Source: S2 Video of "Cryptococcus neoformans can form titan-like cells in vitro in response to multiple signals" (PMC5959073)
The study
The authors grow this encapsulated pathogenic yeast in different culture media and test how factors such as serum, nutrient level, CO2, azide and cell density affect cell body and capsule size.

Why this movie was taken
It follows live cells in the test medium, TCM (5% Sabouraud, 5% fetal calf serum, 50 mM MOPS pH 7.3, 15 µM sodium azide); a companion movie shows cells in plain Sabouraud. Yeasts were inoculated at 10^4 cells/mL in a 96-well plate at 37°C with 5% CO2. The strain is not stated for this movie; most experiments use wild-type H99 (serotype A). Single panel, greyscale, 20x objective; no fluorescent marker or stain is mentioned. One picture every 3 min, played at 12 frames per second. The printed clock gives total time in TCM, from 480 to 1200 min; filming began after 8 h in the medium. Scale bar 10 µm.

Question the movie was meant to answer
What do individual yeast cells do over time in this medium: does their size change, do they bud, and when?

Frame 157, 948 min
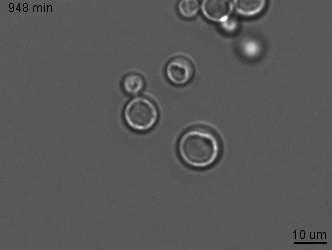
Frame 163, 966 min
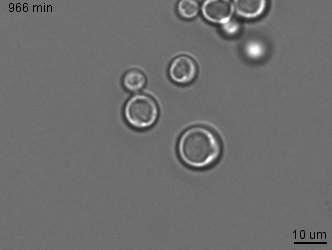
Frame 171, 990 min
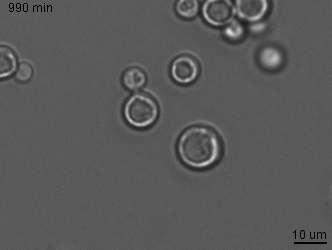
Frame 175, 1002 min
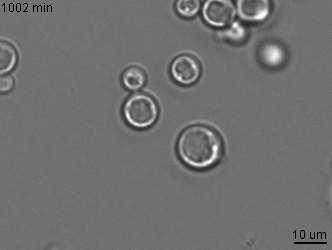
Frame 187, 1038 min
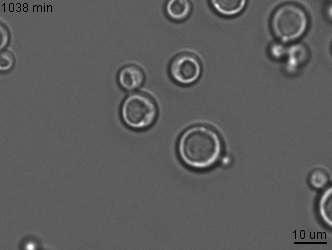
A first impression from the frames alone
The enlarging delay before first budding shortens sharply in later-born cells. The founder that became titan-sized waited almost 8 h after separation and reached about 13.8 µm. The daughter released at 846 min waited about 205 min and budded at about 10 µm. Her own daughter, released at 1158 min, carried a bud within minutes at about 6 µm, and the titan's daughter probably budded about 138 min after emerging. The enlarging state is therefore not passed on unchanged. Rising cell density, secreted signals, loss of azide or recovery of respiration could each shorten it. Birth time and generation are confounded in this movie.

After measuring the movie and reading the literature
Later yeast daughters do not consistently bud sooner
Three of five late daughters with a known or bounded birth time budded within about 140 minutes and at small size, but one late sister did not and a slightly earlier one waited over 350 minutes, so a steady shortening of the delay is not shown.

What could not be tested comes first: the claim needs budding delays for many early and late daughters, followed to a late endpoint, and medium exchange to find a cause. The movie gives six cells of one family and ends at 1200 min.

In this titan-inducing medium a small daughter (T) separates at about 528 min, swells from 5.9 to 13.9 µm without budding, and buds at about 1005-1014 min. The mother's next daughter (B1) separates at 846 and buds at about 1059 min at 10.0 µm. B1's daughter (B1a) comes free at 1158 and shows a bud one frame later, at about 6.3 µm. T's daughter buds at about 1143 min, some 135 min after emerging. The listed times are there, and these four follow the claimed order.

Two of six family cells do not. B2 emerged at 846 min and had no visible bud at 1200, over 350 min later, no shorter than B1's roughly 345 min; she is out of focus, so a bud above or below is possible. B3 emerged within minutes of B1a, was in focus, larger (7.1 µm) and still unbudded at 1200. A small free cell of unknown age also stayed unbudded for two hours.

Separation is also a poor starting point. B1a came loose in the frame in which the mother, B1 and T were all displaced by 3 to 11 pixels. From emergence her delay is about 100 min. T's daughter budded while attached. And late cells can be scored only if they bud quickly, which biases late delays downward.

In Sabouraud, two clumped daughters seem unbudded for at least 250 and 300 min, a weak control because free cells there could not be traced. The third movie confirms long early delays (2 of 2 cells, at least 375 min) but ends at 900 min.

Evidence against my reading: all three late cells seen to bud did so small, and none of four early cells budded within 340 min of emergence. A culture-time switch is therefore not excluded. Its cause is untested.

The paper says cells enlarge and then continue budding, and that density, conditioned medium and Qsp1 limit size; medium from titan cultures did not. Figures 1, 2 and 5 plot size, not budding time. The nearest paper, PMC5959062, shows that titans arise from inoculum cells while daughters stay typical-sized; another reports new titans from purified titan cultures.

I conclude that the timings are partly right, that a sharp shortening with birth order is not supported, and that the ordinary part is known.

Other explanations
1. Culture-wide change with time (density, Qsp1 or other secreted signals, nutrients): about 30%. For: the three late budders; conditioned medium from 10^6 cultures and Qsp1 block enlargement (Fig 5B, C); the field fills with cells. Against: medium from 10^4 titan cultures, closest to this movie, did not block enlargement; B3 sat in the same medium, was already larger than B1a at her budding, and had not budded. Not tested here.
2. Mother-dependent state (daughters of titan-sized cells bud early): about 5%. For: Ta and the lower-right daughter (2 of 2). Against: B1a, from a 10 µm mother, was the fastest.
3. Generation count: about 3%. T, B1, B2 and B3 share one mother, Ta and B1a are one generation later and both are short (2 of 2), but birth time is confounded with generation.
4. Azide loss or recovered respiration: about 2%. No evidence; the paper calls the azide effect modest and not significant with serum and CO2.

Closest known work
Nearest: PMC5959062 (opened, passages read): 'Titan cells develop from older cells and produce typical sized daughter cells'; live imaging and calcofluor labelling show that inoculum cells swell and later daughters stay typical-sized, and titans bud after enlarging. Same: older cells enlarge, newer ones stay small. Differs: other medium; no daughter time-to-first-bud found in the passages read; its budding rates (82-89 min per bud) are for cells moved to fresh medium. Left as new: only the per-cell emergence-to-bud times of six cells.
PMC5959070 (opened): lower inoculum gives more titans; purified titan cultures returned to inducing conditions give mixed populations including new titans, against fixed loss of the state.
PMC8510536 (opened): unbudded 2C arrest and Cln1 before titan formation.
PMC9426920 (opened): C. gattii, budding phase then unbudded phase.
PMC5959073 (opened): source paper.

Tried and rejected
Upper-right cluster daughter (emerges about 867; bud-like body at 1023, free by 1056): not counted, because stray out-of-focus bodies pass through and the 'bud' leaves too soon. If it were a true bud, it would be a delay of about 155 min or less in a cell born at nearly the same time as B2, so against a pure birth-time rule. B2 tracking after 1070 dropped because of defocus; lack of a bud judged by eye, a bud along the optical axis cannot be excluded, though an out-of-focus cell in S3 did show its bud from the side. B1 diameter of 7.7 µm withdrawn after recheck. Shift of the small lower-left cell too noisy to use. Tracing free S1 daughters failed: they drift between frames. No statistics at this sample size.

